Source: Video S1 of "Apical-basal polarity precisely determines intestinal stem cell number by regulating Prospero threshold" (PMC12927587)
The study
The authors image pupal midguts dissected and kept alive in gelatin-containing medium, and use lineage tracing and stained tissue, to ask how cell polarity and the transcription factor Prospero (Pros) relate to the number of adult intestinal stem cells.

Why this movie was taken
It is part of the basic description of normal, unmanipulated division and a test of the imaging platform. A pupal intestinal stem cell (pISC) is filmed at about 46 h after pupal formation. Red is membrane-targeted (myristoylated) tdTomato driven by esg-Gal4 in the stem cell lineage; green is Pros tagged with GFP at its own gene. Left panel: red and green merged; right panel: green alone. Confocal stacks were taken every 60 s at 25°C; the printed clock (min:s) runs from 0 to about 32:47. Scale bar 10 µm. The apical and basal sides are not labelled.

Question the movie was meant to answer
Where is Pros in the cell before, during and after division, and how is it distributed between the daughters?

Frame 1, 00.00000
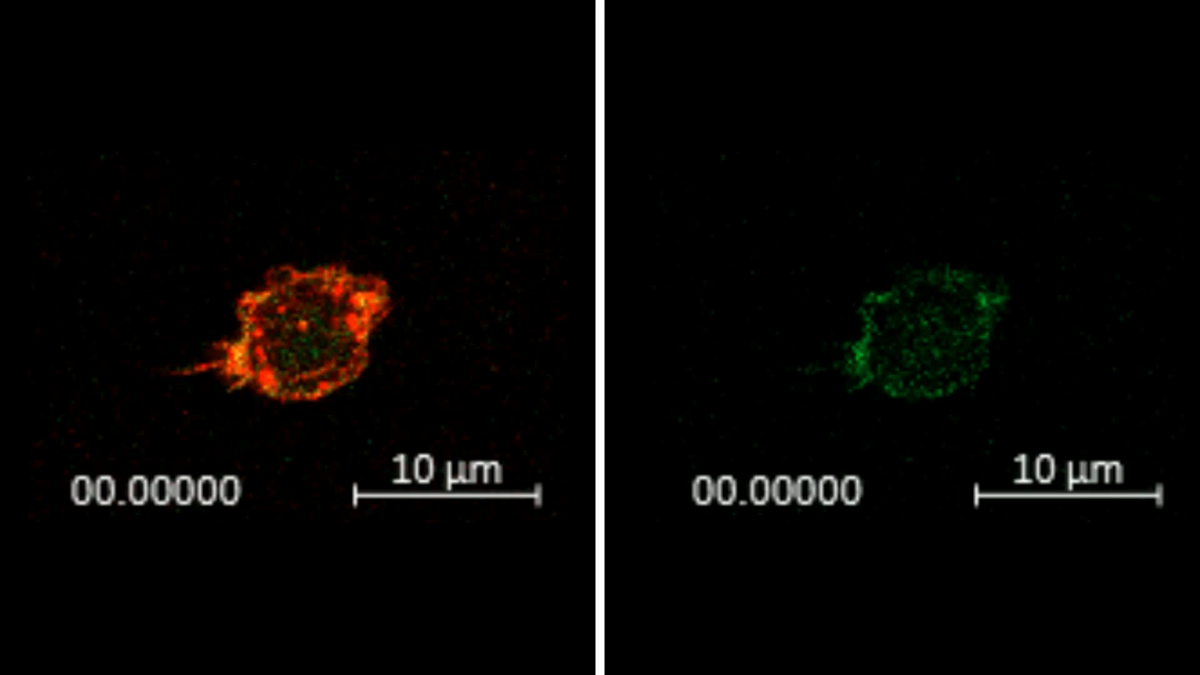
The cell is a pupal intestinal stem cell (pISC), one of the progenitors from which the adult midgut's stem cells and hormone-secreting enteroendocrine cells arise. Myristoylated tdTomato outlines its membranes, and endogenously tagged Pros-GFP reports a transcription factor that promotes enteroendocrine fate when it acts in the nucleus. In neuroblasts, Pros is held at one side of the mitotic cortex by an adaptor, Miranda, and passes to one daughter. Earlier work in pupal midgut also described unequal Pros inheritance. This movie tests whether, and when, Pros becomes polarised here, and which daughter receives it.

The pISC is still a single cell, about 7 µm across, with no cleavage furrow. Its body is rounded, but its edge is ruffled and it keeps a thin process on one side, so it has not fully withdrawn its protrusions. Low Pros and a change from irregular to round shape are signs this group uses to find pISCs near their first asymmetric division (PMC10701448). The tdTomato-bright spots inside are probably endosomes or other trafficking membranes. Pros is faint. It is grainy across a central zone about 3 µm wide where tdTomato is low, so relative to tdTomato it is about twice as high there as at the edge. A low nuclear pool would look this way, although no sharp nuclear border is visible. Pros at the edge and at the base of the process follows the membrane marker and forms no clear crescent, so thick membrane could account for it. The cell may be entering mitosis, but without a DNA or spindle marker its stage remains uncertain.

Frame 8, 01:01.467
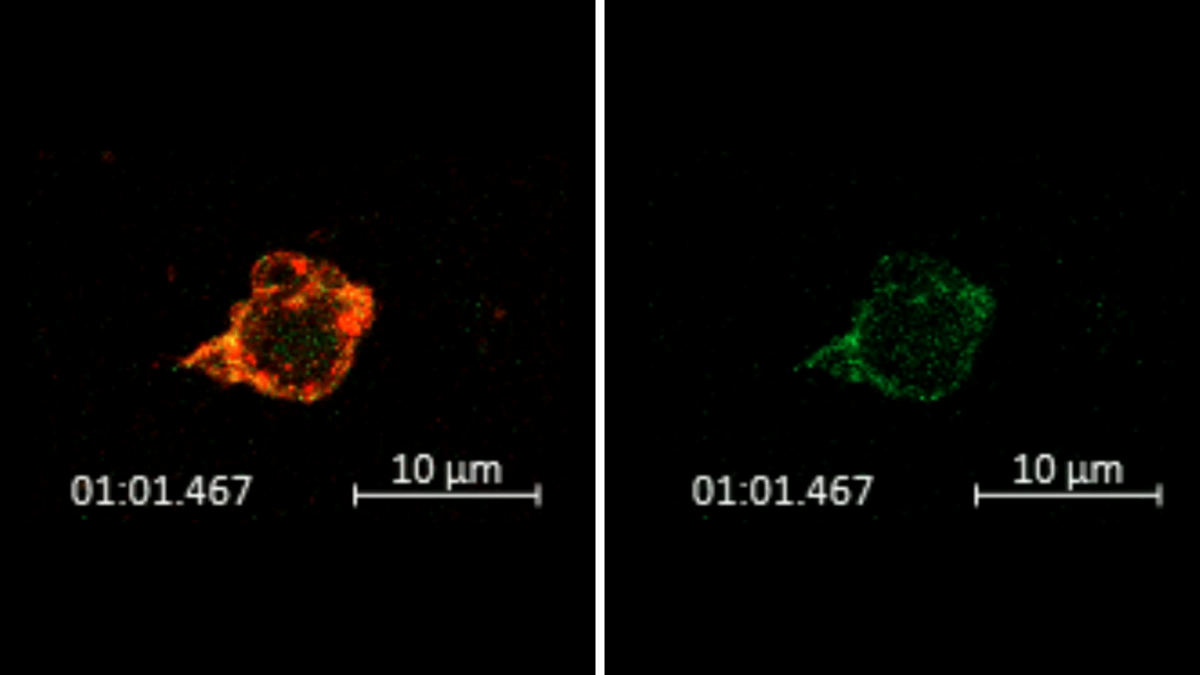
The pISC is remodelling its surface quickly and is still undivided. Within a minute, a small ruffle on one flank has been replaced by a rounded, membrane-bounded bulge about 2.5-3 µm wide, while the thin process has become a shorter, broad-based cone. The bulge looks like a bleb, in which cytoplasmic pressure lifts membrane off a locally weak actomyosin cortex. The membrane line across its base does not settle this, because a large vacuole, a folded protrusion or a shift in focal plane could look similar. The shorter process fits retraction, as expected if the cell is rounding for mitosis, but its tip may simply have left the imaged plane.

Pros still fills the cell's centre as faint grains where tdTomato is low, at nearly the same level as a minute ago and about twice as high relative to tdTomato as at the edge. This keeps a low nuclear pool the likeliest reading, though it is far from a bright nucleus. Along the edge Pros traces both sides of the cone and the membrane-rich opposite flank. Because these are also the places where tdTomato is strong, they are not evidence of a polarised crescent.

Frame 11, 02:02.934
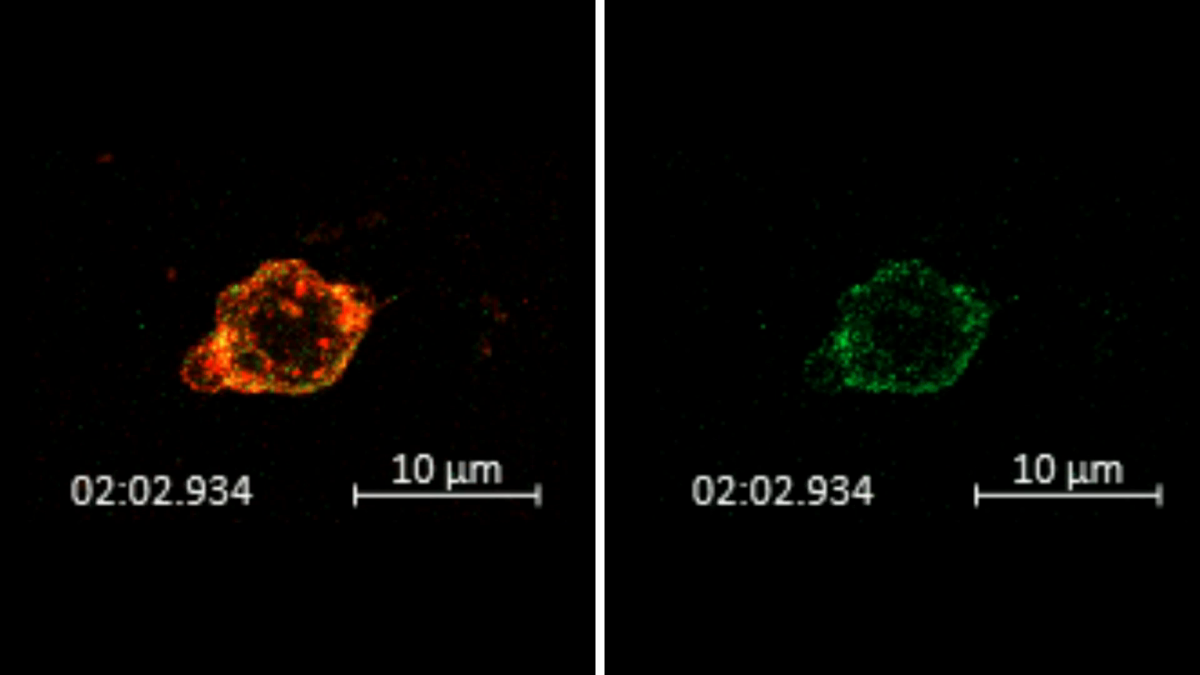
The pISC is losing Pros from its centre as Pros rises at its edge, while its surface keeps forming and withdrawing bulges and it remains one cell. Within a minute, central Pros has fallen by about half although tdTomato there has not fallen. Pros has about doubled on the flank opposite the earlier bulge and now slightly outpaces tdTomato there. If the central pool was nuclear, this fits its release at nuclear envelope breakdown. In neuroblasts, Miranda returns to the cortex as a crescent only after that step (PMC5783611). A focal plane that has moved out of the nucleus could produce the same contrast, and Pros still lies on several sides, so no single crescent is evident. The new lobe holds little Pros.

The flank bulge has collapsed into a low dome, which favours a bleb over a stable vacuole: a bleb retracts as actomyosin reassembles beneath the lifted membrane. Meanwhile the tapered process has given way to a rounded lobe about 2-2.5 µm wide, probably a new bleb at its base or the process itself swelling as it withdraws. A fine thread now extends from the membrane-rich opposite end, perhaps a retraction fibre or a thin protrusion entering the focal plane. Such unrest fits a cortex being reorganised for mitosis, though stress in the explant could also cause it.

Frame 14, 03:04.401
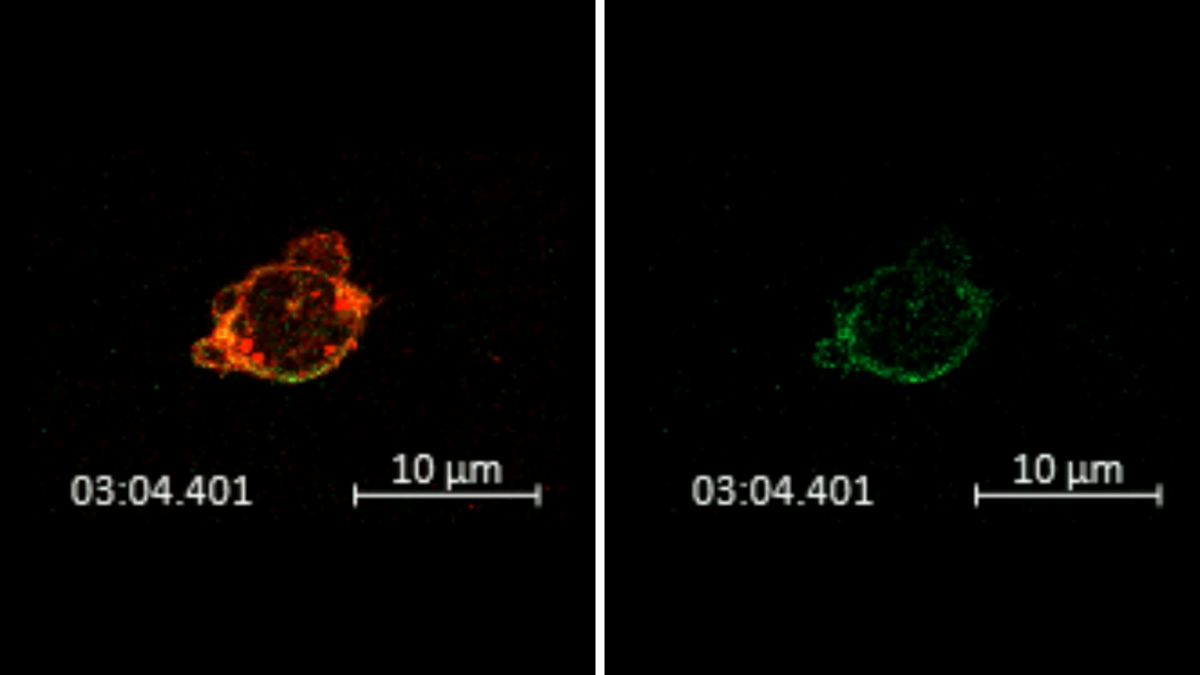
The pISC body has rounded up: its angular, ruffled outline has become a smooth, nearly circular edge, as expected when actomyosin tension rises evenly around a mitotic cell. Its interior also holds fewer large tdTomato-bright compartments, most of which now lie near the periphery. That could mean a spindle is pushing organelles outward, but a different focal plane could look the same.

Blebbing continues around this rounder body. A bulge about 3 µm wide has grown beside the former dome and a smaller one has appeared on the adjacent flank, while the lobe at the old process has shrunk. This turnover within a minute fits pressure venting through weak spots in the cortex.

Pros stays low in the cell's centre, at little more than half its starting level, which makes a lasting loss from the interior more likely than a passing shift in focus. It is sparse in the large bleb. A short arc opposite that bleb now shows more than twice as much Pros relative to tdTomato as the other sides, the first edge enrichment that membrane thickness does not readily explain. It could be the start of a cortical crescent, but Pros still marks other sides, and one time point cannot establish polarity.

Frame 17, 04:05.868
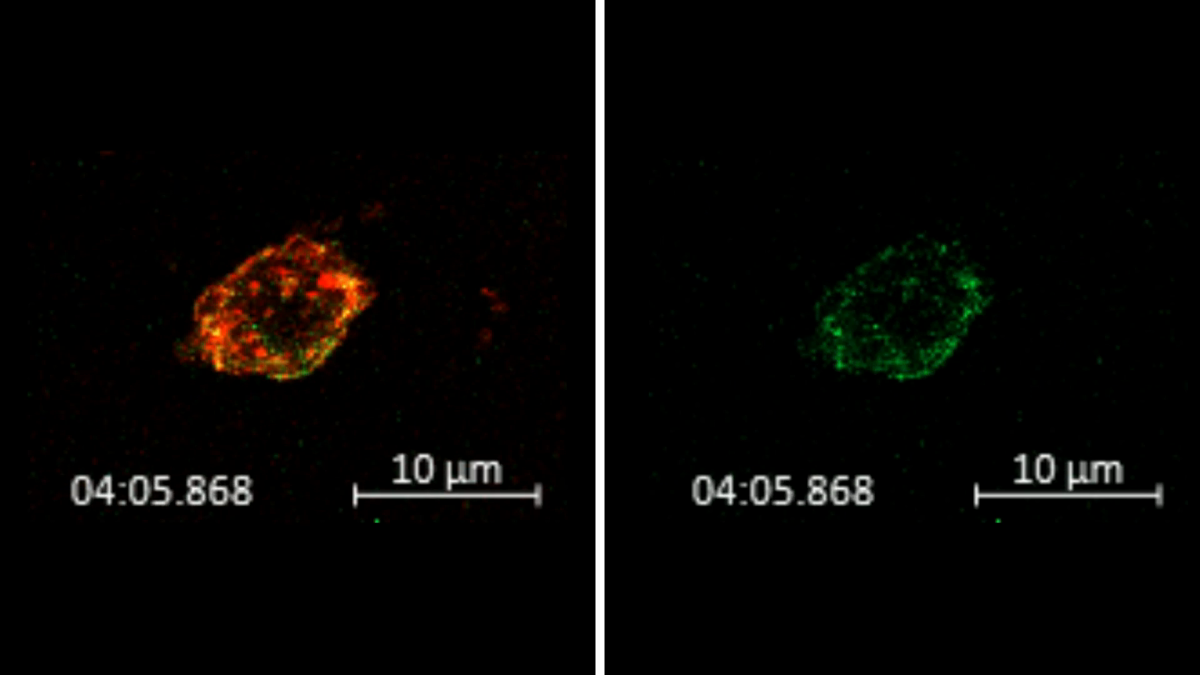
The pISC has withdrawn its blebs, or carried them out of the imaged plane, and is still undivided. The 3 µm bulge and the smaller flank bulge are no longer distinct, and only faint wisps of membrane remain outside the body. Retraction within a minute is normal for blebs once actomyosin reassembles beneath them. The body is now an angular oval, longest between the old process and the membrane-rich end. Without a furrow, this is not evidence of anaphase elongation: the patchy, partly doubled edge suggests a different optical level or folded membrane.

tdTomato-bright compartments again lie well inside the cell, so the peripheral clearing I tentatively linked to a spindle was not sustained in this view.

Pros remains relatively high against tdTomato on the flank opposite the lost bleb, but it is grainier and spreads further toward the membrane-rich end. The bias has lasted two time points without sharpening into a crescent; Pros still marks other sides and shows no nuclear accumulation.

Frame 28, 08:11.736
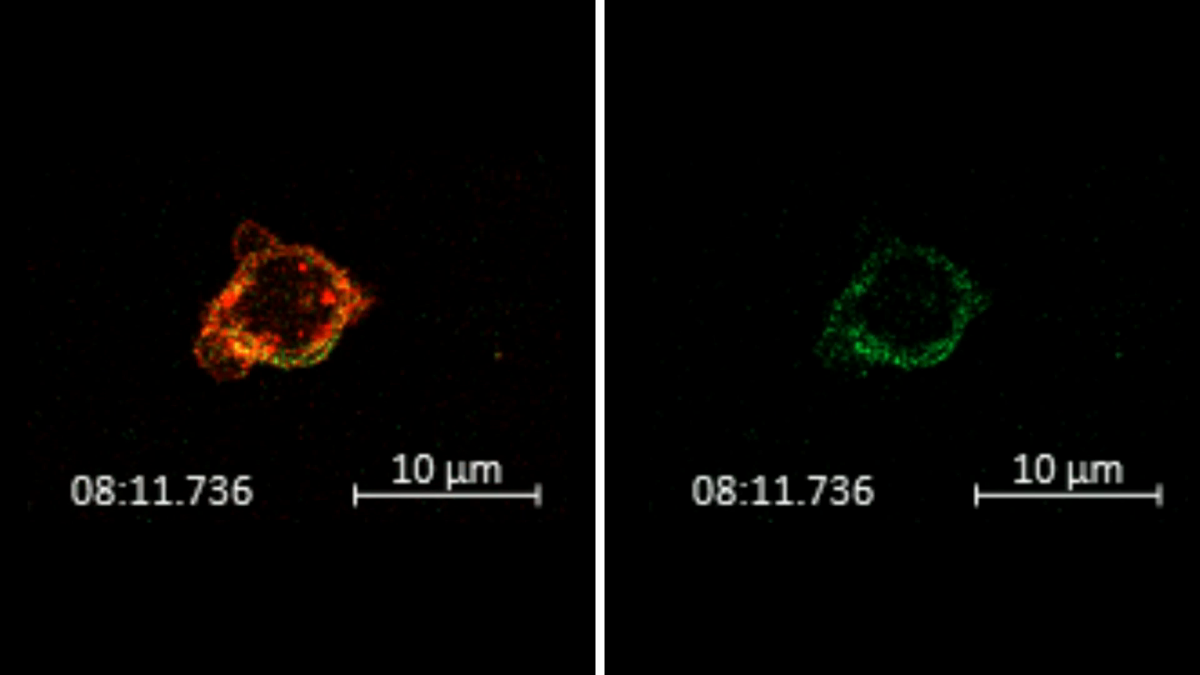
The pISC is holding Pros on one stretch of its cortex while the rest of its surface keeps remodelling, so the bias I called tentative now looks like real, though incomplete, polarity. At each minute since the last note, the same flank has stayed rich in Pros relative to tdTomato, and it is now a broad arc. Blebs came and went over the same period without displacing it, which favours anchoring to the cortex over passive membrane folding. A Miranda-like adaptor could do this, but none is visible here. Pros still lines other sides, and its signal beside the end bleb coincides with dense membrane.

The body is compact and undivided, and its centre has cleared again, with the larger tdTomato-bright compartments mostly near the edge. This fits a spindle excluding organelles, probably before anaphase, although an intact nucleus could exclude them too.

At one end, small lobes gave way to a bleb about 3 µm wide, and a smaller one has risen on the flank away from the arc. Both contain little Pros.

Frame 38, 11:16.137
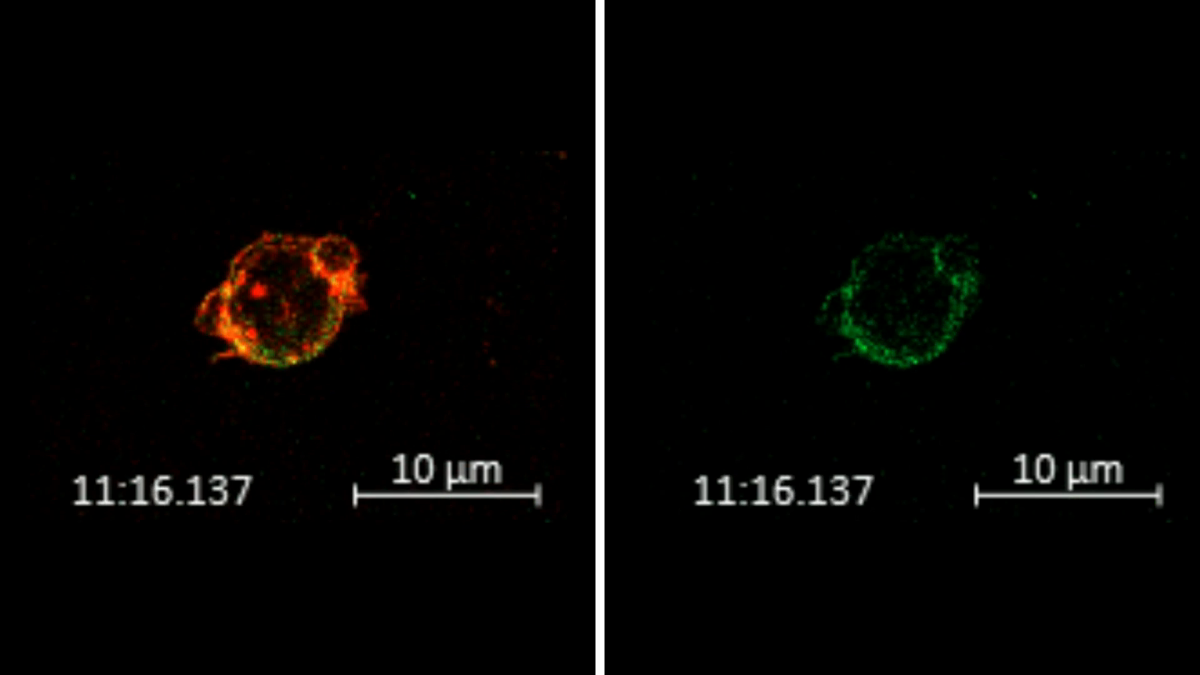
The pISC keeps a rounded body while forming and withdrawing blebs, now mainly at two opposite ends flanking the Pros arc. A tense cortex venting cytoplasmic pressure through weak spots would explain this, although nothing here reports tension or pressure. The earlier flank bleb was gone within a minute. The body then became almost circular, about 7 µm across, with a rounded bleb at each end. One has since shrunk to a small cone, and the other has given way to a bleb about 2.5 µm wide beside folded membrane. Anaphase can soften polar cortex, but with no elongation or furrow these blebs do not establish a division axis.

Pros stays on the same flank through this turnover, strengthening the case for cortical anchoring. The arc remains grainy and incomplete, with some puncta just inside it, perhaps a cytoplasmic pool or obliquely cut cortex. Its inheritance will depend on spindle orientation: division between the blebbing ends would split it, whereas division across that axis could give most of it to one daughter.

tdTomato-bright compartments have re-entered the centre, so organelle clearing remains an unreliable guide to mitotic stage.

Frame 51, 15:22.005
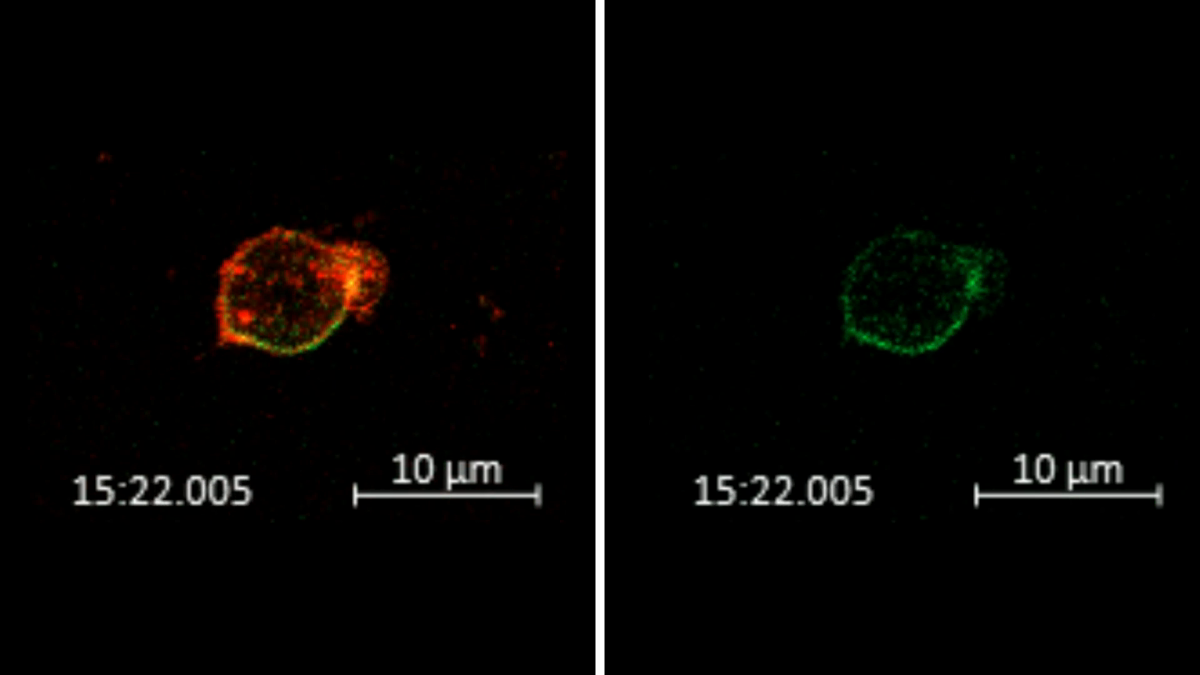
The pISC is concentrating Pros into a tighter cortical crescent while its body stays round, about 7 µm across, and undivided. The arc has kept its place on the same flank every minute and is now a thinner, more continuous line, where Pros is strong relative to tdTomato. Pros on the opposite flank is weaker and patchier. Grains that clustered just inside the arc partway through the interval have become sparser, so a nearby cytoplasmic pool may be loading onto the cortex, though a more perpendicular optical cut could also sharpen the line. Polarisation while the cell is still round would fit a cell before anaphase.

Blebbing has become one-sided: one end's bleb has collapsed to a small cone with a thin thread, probably a retraction fibre, while the other end keeps reshaping a bulge of about 3 µm. Pros at that bulge's base again coincides with dense membrane, so I would not count it as part of the crescent. No elongation or furrow yet reveals the division axis.

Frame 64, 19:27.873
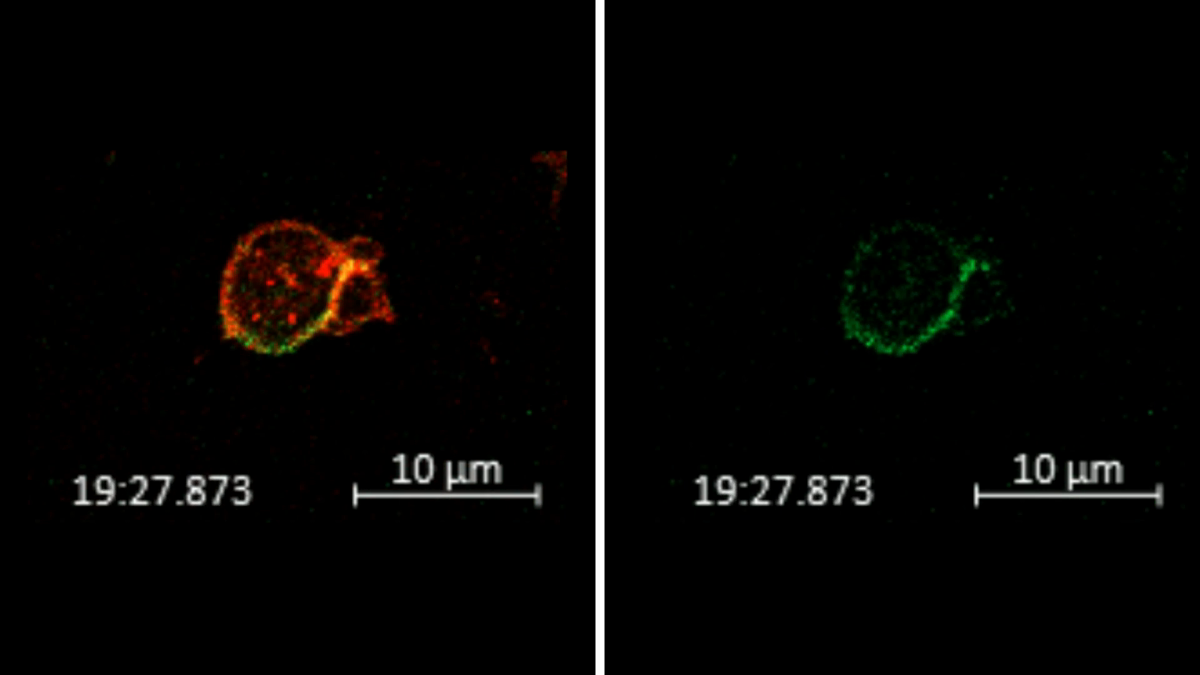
The pISC keeps its Pros domain on the same flank while remaining undivided, strengthening the case for stable cortical polarity before cytokinesis. Pros first spread into a thicker, grainier band for about three minutes, then became a narrower line again, so I would withdraw last note's suggestion of cytoplasmic loading: a shifting optical cut could explain both changes. The line now continues beneath the protruding lobes. Its stretch nearest the original flank is rich in Pros relative to tdTomato, but farther along it coincides with dense membrane and is less convincing.

The protruding bulge has broken into several lobes and then become an angular, Pros-poor compartment. The strong membrane line across its base is unexpected for a simple bleb and suggests a folded protrusion or overlapping membrane. At the opposite end the cone has flattened, leaving a fragment of its thread, consistent with a retraction fibre.

The body is now slightly longer toward the Pros flank, but the flattened side beside the lobes could account for this. No furrow yet sets the division axis.

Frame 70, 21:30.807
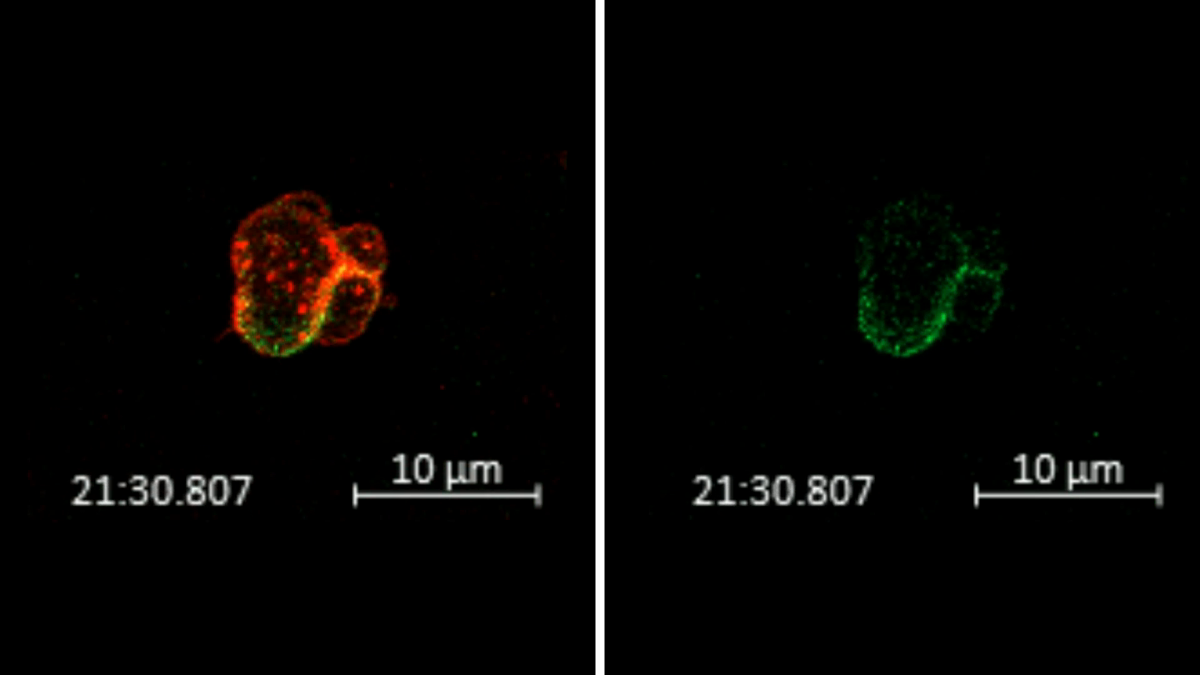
The pISC has probably entered anaphase, and its long axis now runs through the Pros crescent. It was still a broad oval a minute ago. Its body has since lengthened from about 7 to more than 8 µm and narrowed to about 5.5 µm, with a shallow indentation on the flank away from the lobes. Elongation with narrowing fits spindle poles separating while contractile actomyosin gathers at the equator, but the waist is one-sided and not yet a furrow, and the lobes may be pressing on the opposite side.

Pros now forms a cup around one pole, with grains just inside it, while the opposite pole has little. If the furrow forms at this waist, one daughter should inherit most of the cortical Pros, answering the axis question I left open.

A shallow, Pros-poor bleb has risen at the opposite pole, as happens in other cells when polar cortex softens during anaphase. The angular side compartment has rounded up beside a swelling neighbour, and both now hold tdTomato-bright spots, so they probably contain cytoplasm.

